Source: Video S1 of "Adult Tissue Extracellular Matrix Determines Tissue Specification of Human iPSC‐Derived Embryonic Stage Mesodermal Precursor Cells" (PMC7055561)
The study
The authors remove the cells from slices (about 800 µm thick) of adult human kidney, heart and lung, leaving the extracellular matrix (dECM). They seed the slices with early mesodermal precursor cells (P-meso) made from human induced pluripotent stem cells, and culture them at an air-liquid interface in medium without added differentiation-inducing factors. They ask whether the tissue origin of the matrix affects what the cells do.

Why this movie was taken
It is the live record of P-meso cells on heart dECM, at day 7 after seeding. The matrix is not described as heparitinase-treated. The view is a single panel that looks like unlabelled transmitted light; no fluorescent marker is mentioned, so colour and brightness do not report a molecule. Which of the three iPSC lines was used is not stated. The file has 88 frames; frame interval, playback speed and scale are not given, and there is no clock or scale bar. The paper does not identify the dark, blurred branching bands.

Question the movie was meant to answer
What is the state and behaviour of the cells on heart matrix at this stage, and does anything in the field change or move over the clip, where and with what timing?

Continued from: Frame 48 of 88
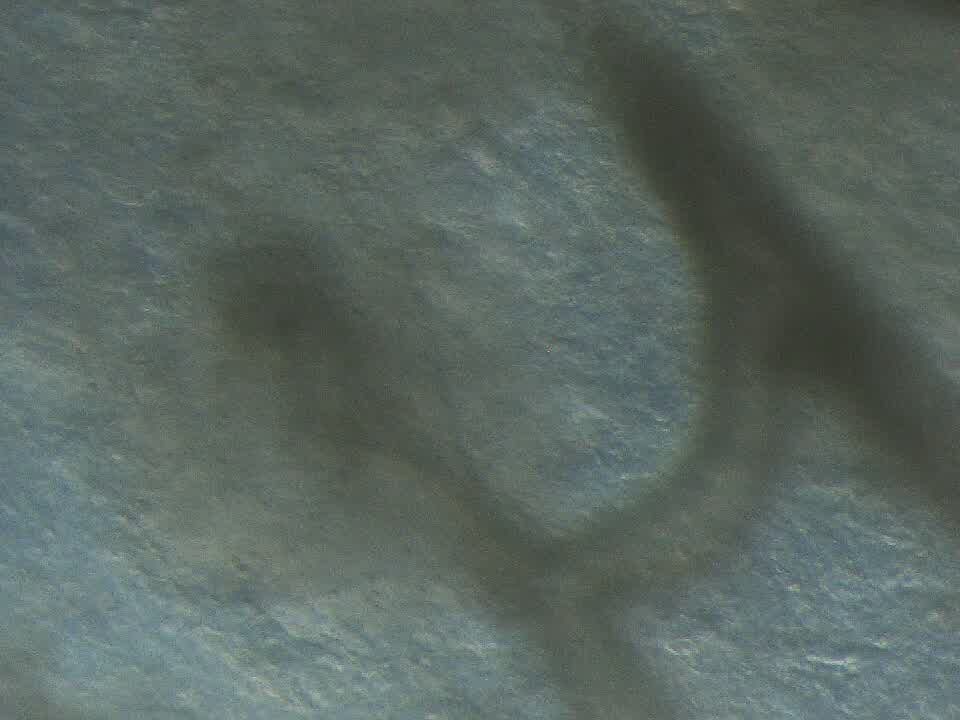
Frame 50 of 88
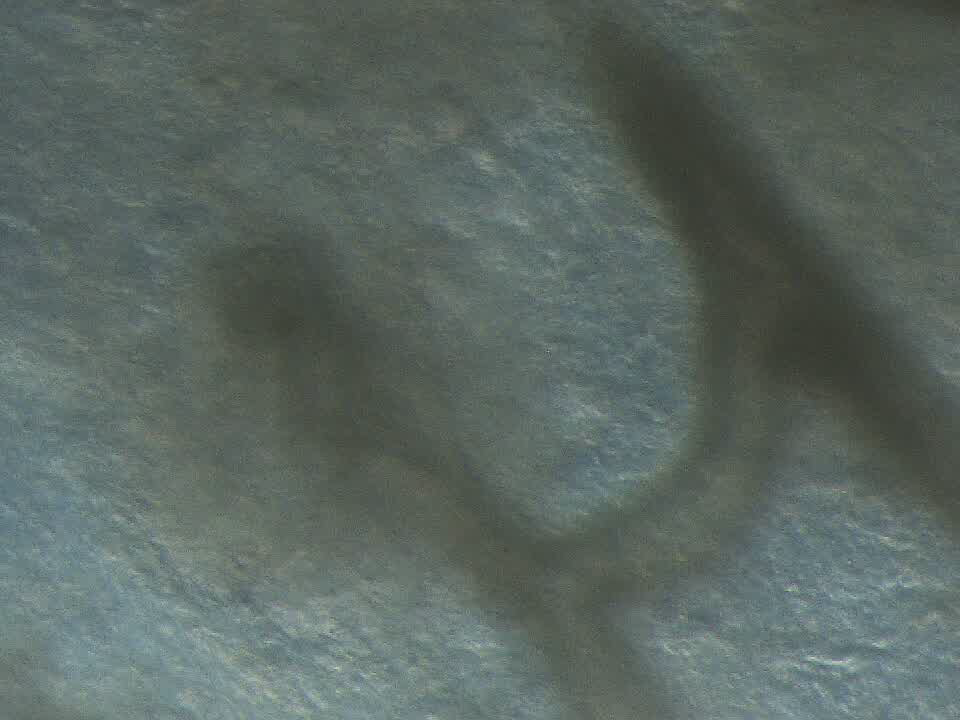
The cells carry the fourth contraction to its peak, so shortening is still being completed and relaxation has not clearly begun. The fold below the left-hand band flattens further through frame 49 and stays flat at frame 50, with the oblique fibrous texture along its former edge at its sharpest and displaced furthest from the loop. Tissue beyond the long band, which was only a third of the way through its change at frame 48, has now caught up, so almost the whole sheet is contracted together.

The peak comes three or four frames after onset, much as in the second and third beats. If these are cardiomyocytes, calcium would still be holding cross-bridges active in the early cells while later ones finish shortening, which would round off the top of the twitch. The fold's texture moves by about half a percent of the field's width while tissue toward the loop moves less. The tissue between them is therefore stretched, and the fold is probably flattened at least partly by this pull. A return toward the resting shape is still needed to complete this beat.

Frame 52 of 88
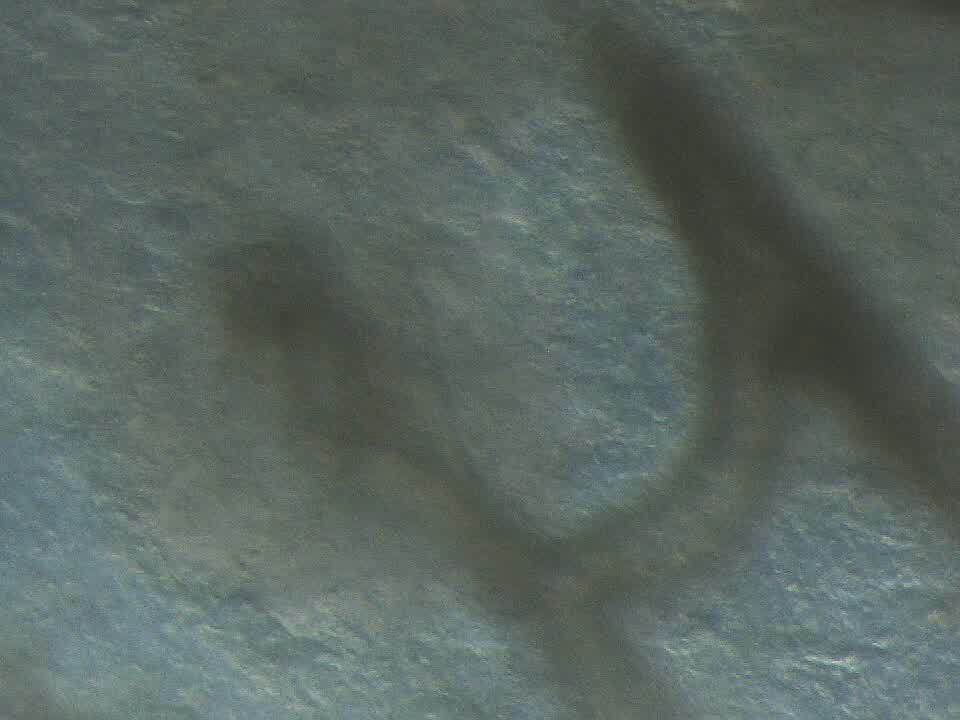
The cells now relax from the fourth beat, and they let go in sequence. Release begins at frame 51. By frame 52 the tissue around the fold has given back about half of its deformation: a soft dark edge is returning below the left-hand band and the oblique texture beside it is softening. Tissue inside the loop follows slightly behind, while tissue beyond the long band has barely begun to release.

This is the order in which the regions contracted, so the sheet passes through a brief mixed state in which early regions recoil as late ones still pull. In coupled cardiomyocytes, a travelling action potential would give each region its own start and its own calcium decline a little later than its neighbour's. Slow mechanical transmission through the matrix could also delay the far side, and this movie cannot separate the two. In other iPSC-cardiomyocyte sheets, contraction and relaxation also spread as waves, not always from the same place as the electrical signal [PMC7511828]. Falling tension and strained matrix are probably restoring the fold together.

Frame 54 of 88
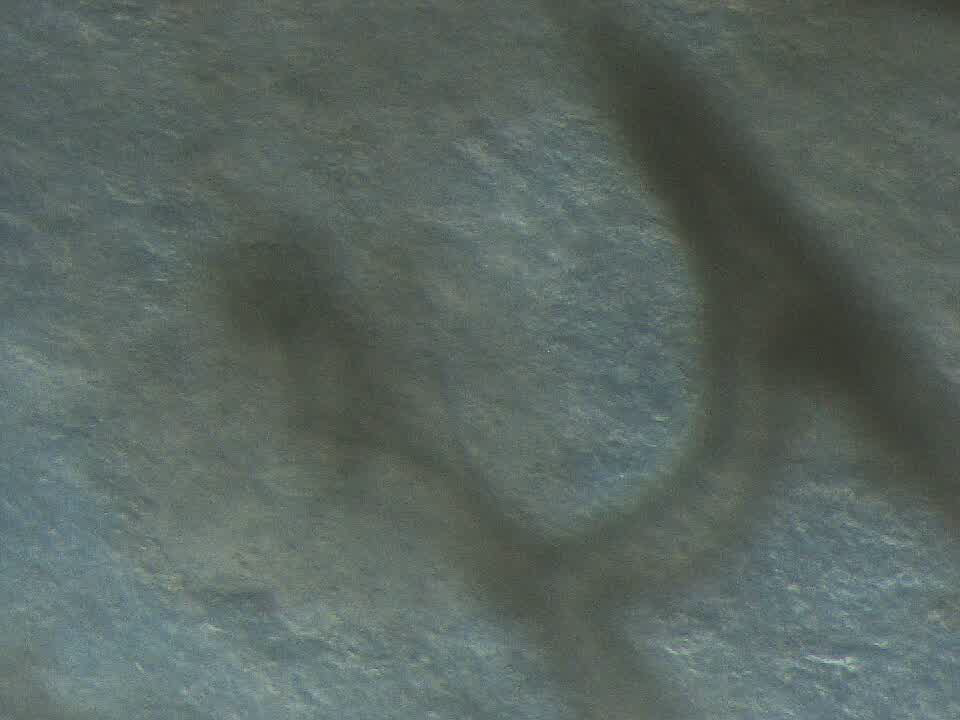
The tissue nearly completes its relaxation from the fourth beat. The fold below the left-hand band darkens at frame 53 and by frame 54 has a broad, clear edge close to its resting form, while tissue inside the loop is also nearly back. Only the tissue beyond the long band remains noticeably displaced, with about a third of its deformation left, so the last cells to be pulled or activated are again the last to settle.

The sheet takes about seven frames from onset to near-complete recovery, and four to five between half-rise and half-fall, as in the second and third beats. That supports a reproducible twitch. Around the fold, cell tension has probably fallen enough for the stretched matrix to restore its shape; if these are cardiomyocytes, most cytosolic calcium would have been cleared there. The late region should still settle before the sheet is fully at rest.

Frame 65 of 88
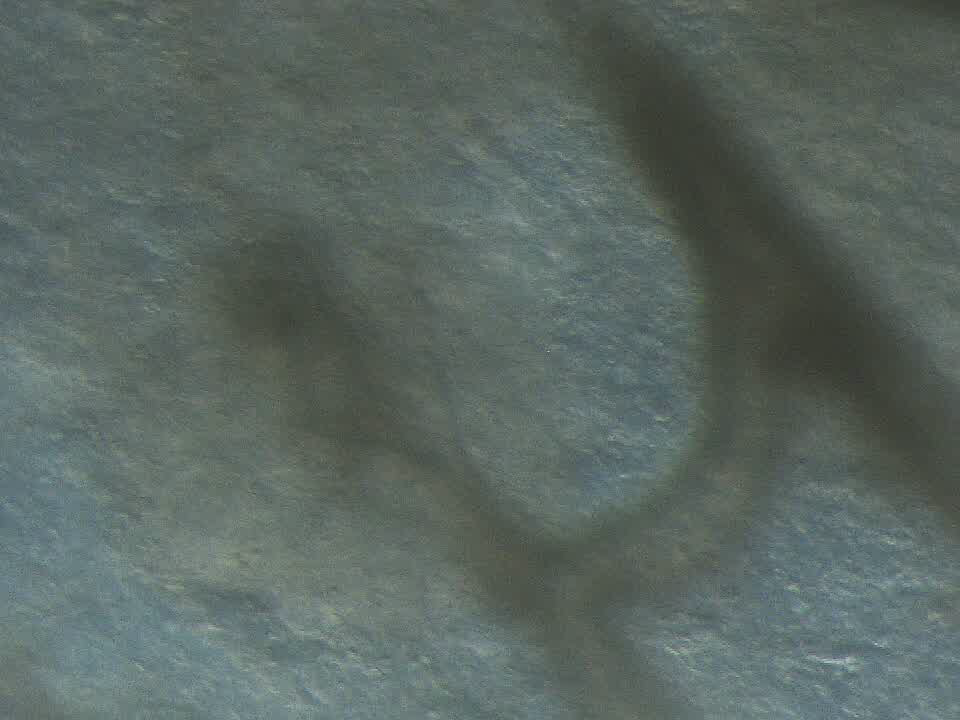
The cells rest after the fourth beat, and no fifth has begun by frame 65. Tissue beyond the long band settles within a few frames of frame 54, and then the whole sheet keeps its resting shape. The fold below the left-hand band has its usual broad edge and the texture beside it stays in place.

More than eighteen frames have now passed since the fourth onset, longer than either of the two previous intervals of sixteen to seventeen. The trigger is therefore not strictly regular, although the deformation it produces has been. In immature cardiomyocytes, small cycle-to-cycle differences in pacemaker current or calcium release could delay the drift to threshold; rhythmically active smooth muscle could also vary. In other preparations, spontaneously beating iPSC-derived cardiomyocytes also show beat-to-beat variation [PMC6773847]. The movie measures neither voltage nor calcium. The quiet state also shows that little residual tension accumulates between beats.

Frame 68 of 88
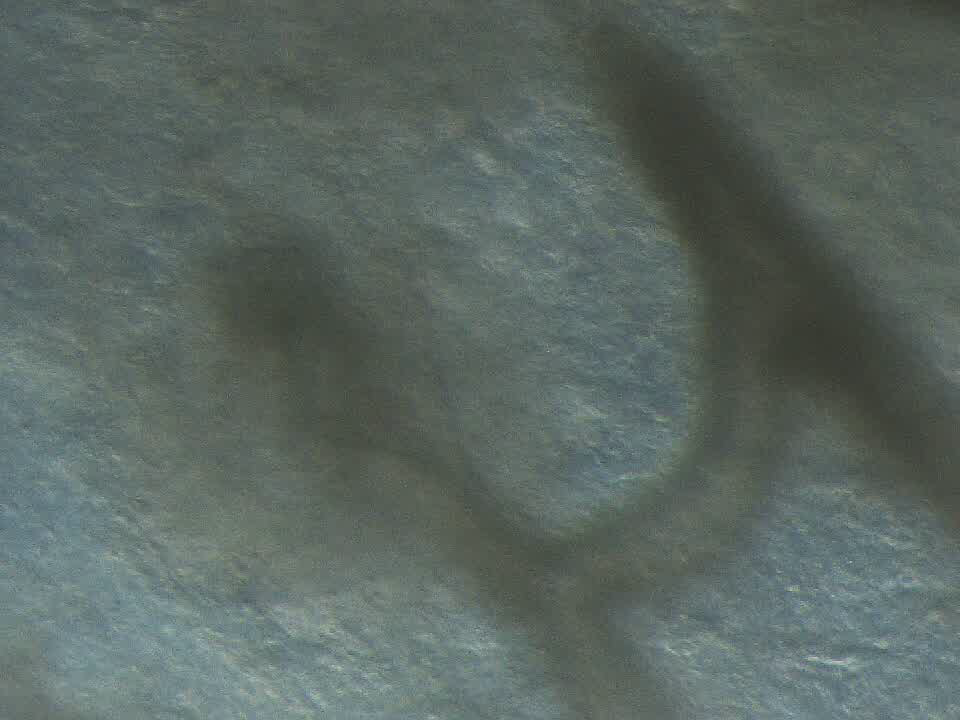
The cells contract a fifth time after the longest pause so far. The fold below the left-hand band still has a clear shape at frame 66, begins to soften at frame 67 and has nearly flattened by frame 68. As it flattens, oblique fibrous texture sharpens along its former edge and slides away from the loop, the lower part of the left-hand band darkens and the upper end of the long band pales. Tissue beyond the long band is only about halfway through its change, keeping its usual lag.

This interval is nearly twenty frames. Successive complete gaps run sixteen to seventeen, seventeen, then nearly twenty, so the beat recurs reliably while its pause varies and may be lengthening. In immature cardiomyocytes, a slower drift to firing threshold or weaker calcium cycling could delay the next beat. The deformation itself closely repeats earlier beats, including its order across the sheet, suggesting that the same coupled cells pull on the same matrix from the same starting side each time. Recoil has not begun.

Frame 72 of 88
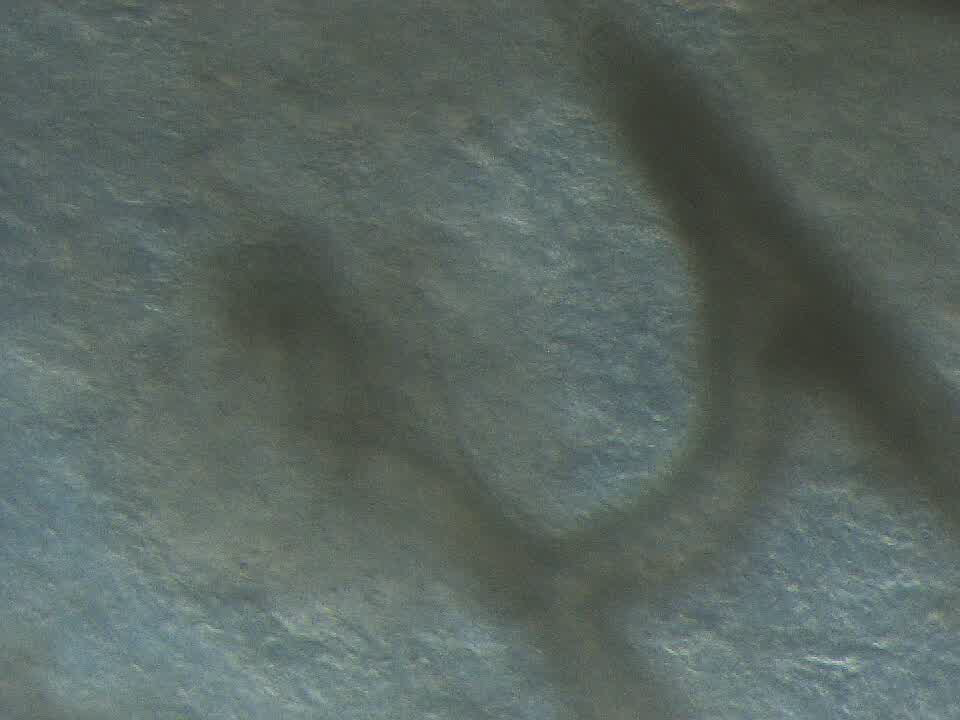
The cells pass the peak of their fifth contraction and are already well into relaxation. The oblique fibrous texture along the flattened fold is sharpest at frames 69 to 70, softens at frame 71, and by frame 72 the fold's dark edge is returning and nearly two-thirds of the deformation around it is gone. Tissue beyond the long band is still mostly contracted, releasing late as before.

Release starts about four or five frames after onset, as in the fourth beat, and four to five frames again separate half-rise from half-fall. The longer pause before this beat has therefore not visibly changed the time under tension. In cardiomyocytes, that would fit a calcium rise and cross-bridge cycle that run to completion once triggered, with the variable part lying in the pacemaking between beats. The late release on the far side again fits staggered activation across coupled cells, or slow transmission of the pull through matrix.

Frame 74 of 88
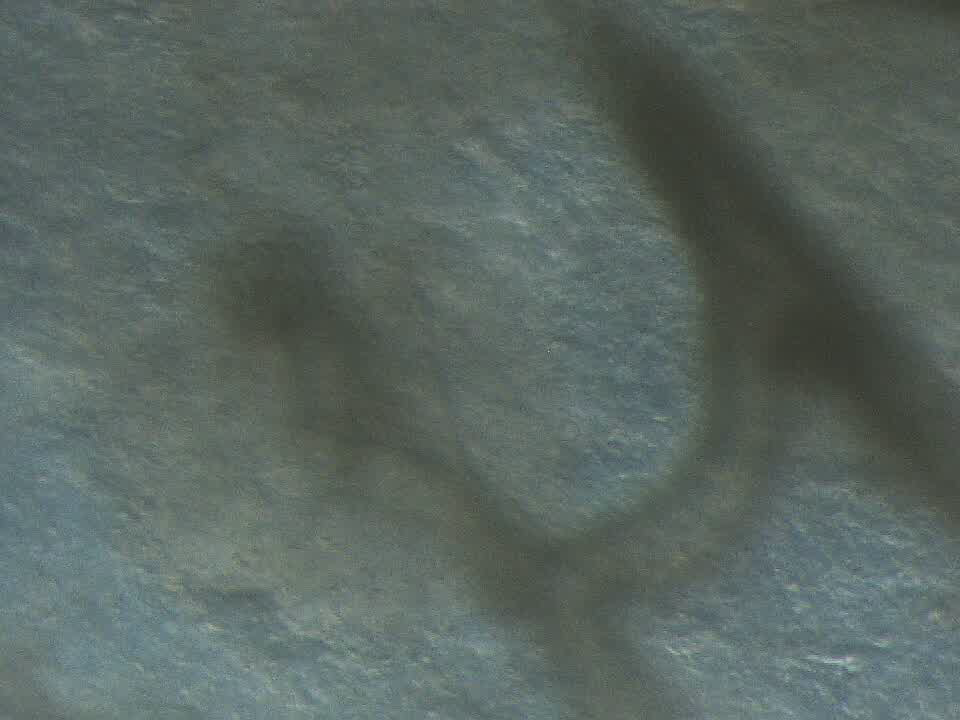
The tissue completes almost all of its fifth relaxation. The fold below the left-hand band darkens at frame 73 and has a distinct upper edge by frame 74, while the oblique texture beside it softens and returns to its resting place. Tissue beyond the long band has only a small part of its deformation left, so the recovery that began on the left has now nearly crossed the sheet.

About seven frames separate onset from this nearly restored shape, as in the third and fourth beats. The same coupled cells therefore seem to cycle through a reproducible twitch, even though the pauses between beats vary. Falling tension, through calcium removal if these are cardiomyocytes, probably lets the stretched matrix restore its shape. Some recovery may remain in the late region.

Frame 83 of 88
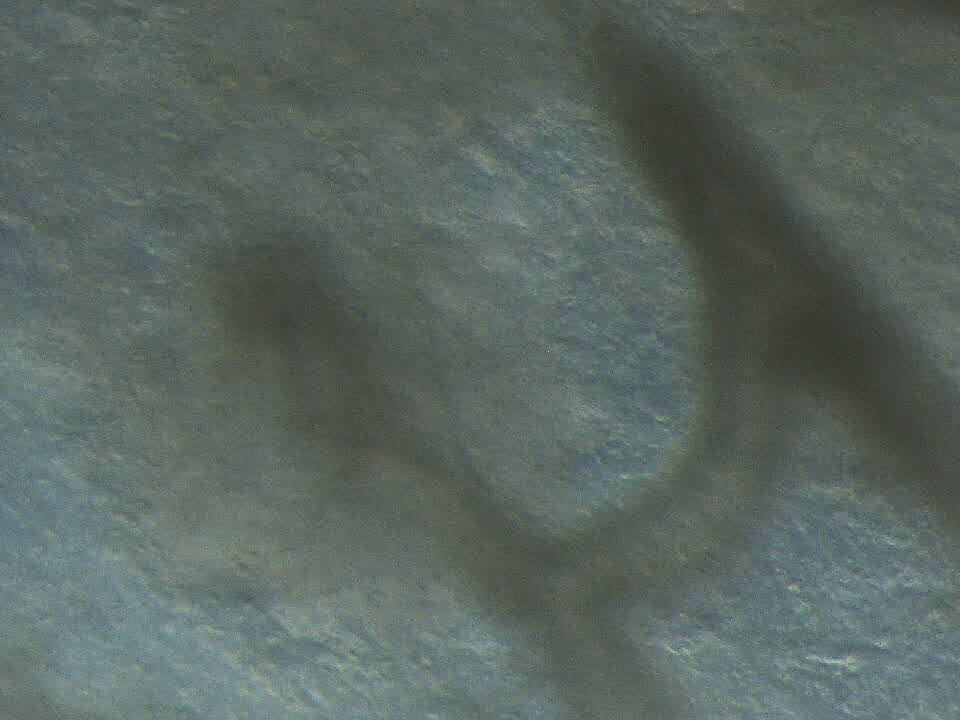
The cells finish relaxing from the fifth beat, rest, and then start a sixth. The fold below the left-hand band is fully restored by about frame 75 and stays close to its resting form through frame 81. By frame 83 it has faded to a shadow and its texture is sliding away from the loop, about halfway to its contracted position. The loop's inner left margin is more distinct and the upper end of the long band is paler, while tissue beyond the long band has hardly moved, so shortening is probably still under way.

This onset follows the fifth by about sixteen frames, so my suggestion that the pauses were lengthening no longer holds. Complete intervals scatter between roughly sixteen and twenty frames, which suggests a recurring but slightly variable trigger. In immature cardiomyocytes, small cycle-to-cycle differences in pacemaker current or calcium release could cause this. Uneven frame timing is less likely, because the beats themselves have kept nearly the same length. Repeated return to one resting shape still favours elastic recoil of the matrix.

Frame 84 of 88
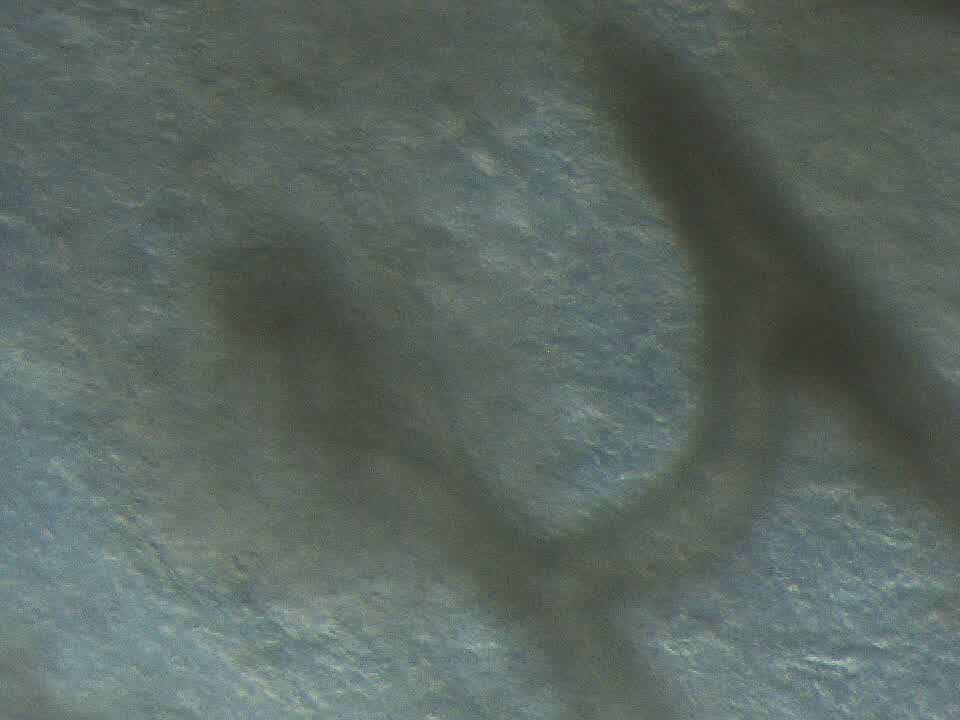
The cells bring the sixth contraction close to its peak, so the beat begun at frame 83 is real. In one frame step the remaining shadow of the fold below the left-hand band almost disappears, oblique fibrous texture sharpens along its former edge and slides further from the loop, and the lower part of that band darkens. Tissue beyond the long band jumps from barely moved to more than half deformed, again one step behind the left side.

Tension again builds over about two frame steps, as in earlier beats. That fits rapid recruitment of coupled cells; in cardiomyocytes, spreading action potentials and calcium release would drive it, though neither is measured. Successive complete gaps are roughly sixteen to seventeen, seventeen, twenty and sixteen frames, so the pause varies modestly without a trend. Six similar deformations, five of them showing the same order across the sheet, make spontaneous, muscle-like beating the strongest reading, with cardiomyocytes likeliest but unproven without markers. Recoil from this beat has not appeared.

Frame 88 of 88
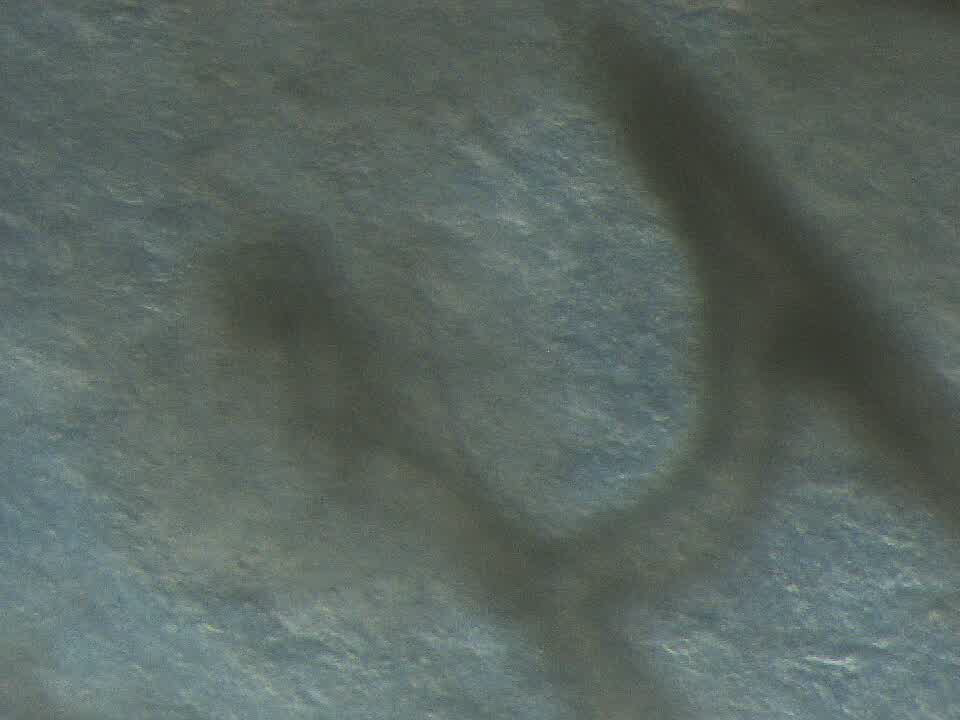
The cells peak in their sixth contraction at about frame 85 and then let go, so this beat gains much of its recoil before the clip ends. The oblique texture along the flattened fold stays sharp through frame 86 and softens at frame 87. By frame 88 a dark edge is returning below the left-hand band and more than two-thirds of the deformation around the fold is gone, while tissue beyond the long band is still mostly contracted. Release begins about four or five frames after onset, as in the fifth beat.

Falling tension is probably letting the strained matrix spring back, though full recovery is not seen. Across the clip, the day-7 tissue shows six reversible twitches that pull hardest around the fold but engage the whole visible sheet, spreading from the left toward the upper right wherever the course of a beat can be followed. This is best explained by spontaneous beating of coupled cardiomyocyte-like cells with a modestly variable interval. Markers and calcium imaging would be needed to confirm that identity, and matched kidney and lung slices to show that heart matrix directs it.

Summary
Human mesodermal precursors, seven days after seeding on decellularized heart slices, form tissue with the matrix that repeatedly contracts and recoils. The sheet twitches six times: near frames 5, 14, 31, 48, 68 and 84. In each beat the texture around the fold below the left-hand band slides away from the loop by about half a percent of the field's width, the fold flattens and the grain beside it sharpens, then all return. Motion is largest there, but the whole visible sheet takes part; the lower-right tissue moves about one sixth as far. In the five beats that can be followed, the left side leads and the tissue beyond the long band follows about one and a half frames later, in both shortening and release. The first beat is cut off: the recording probably skips seven or eight frames between frames 5 and 6. The clip ends during the sixth recoil.

The other beats rise in about two frames and recover in three to four. The four completed ones last four to five frames between half-rise and half-fall. Cells probably activate as a fast wave, shorten and pull on matrix they are anchored to, which springs back as tension falls. In cardiomyocytes, calcium and cross-bridge cycling would drive this, with gap junctions carrying the wave, but the movie measures none of it. Some of the motion is through focus.

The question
Largely answered for behaviour, not for identity. The tissue on heart matrix is mechanically active at day 7, contracting and relaxing repeatedly without visible stimulation. Frames 50, 69 and 85 show peak contraction; frames 22, 54 and 74 show recovery. The complete gaps are roughly 16.5, 17, 20 and 16 frames, a fairly regular beat with modest variation; the shorter gap between the first two beats spans the skip and is not a true interval. Rate in seconds is unknown. Spontaneous beating of cardiomyocyte-like cells is the best reading, but phasic smooth muscle is not excluded, and cell identity needs markers. One heart slice cannot show that tissue origin of the matrix directs this fate; matched kidney and lung slices are required.

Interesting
1. The pause varies while the twitch barely does. Intervals differ by up to about four frames, yet beat duration is nearly constant, so uneven frame timing is an unlikely cause within this stretch. Variable pacemaking would explain it, and beat-to-beat variation is known in iPSC-derived cardiomyocytes [PMC6773847]. Confidence is moderate, from only four intervals. Long, timestamped voltage and calcium recordings, with pacemaker-current or ryanodine-receptor block, would test it.

2. Contraction crosses the sheet in a fixed order. I am fairly sure of the order, less of its cause: an excitation wave from beyond the left side, or slow mechanical transmission to tissue that is only pulled. In other iPSC-cardiomyocyte sheets the electrical and contraction waves need not start together [PMC7511828]. Simultaneous voltage and motion mapping, then myosin inhibition and gap-junction block, would separate these.

3. The fold may be stretched, not shortened. Tissue between it and the loop lengthens by a few percent as the fold flattens, so the strongest cells may lie elsewhere. Confidence is low to moderate because the sheet also moves through focus. The sheet returns to nearly the same shape, which suggests elastic recoil of the matrix. Three-dimensional motion imaging with troponin, connexin-43 and smooth-muscle staining of the same area would locate the muscle.

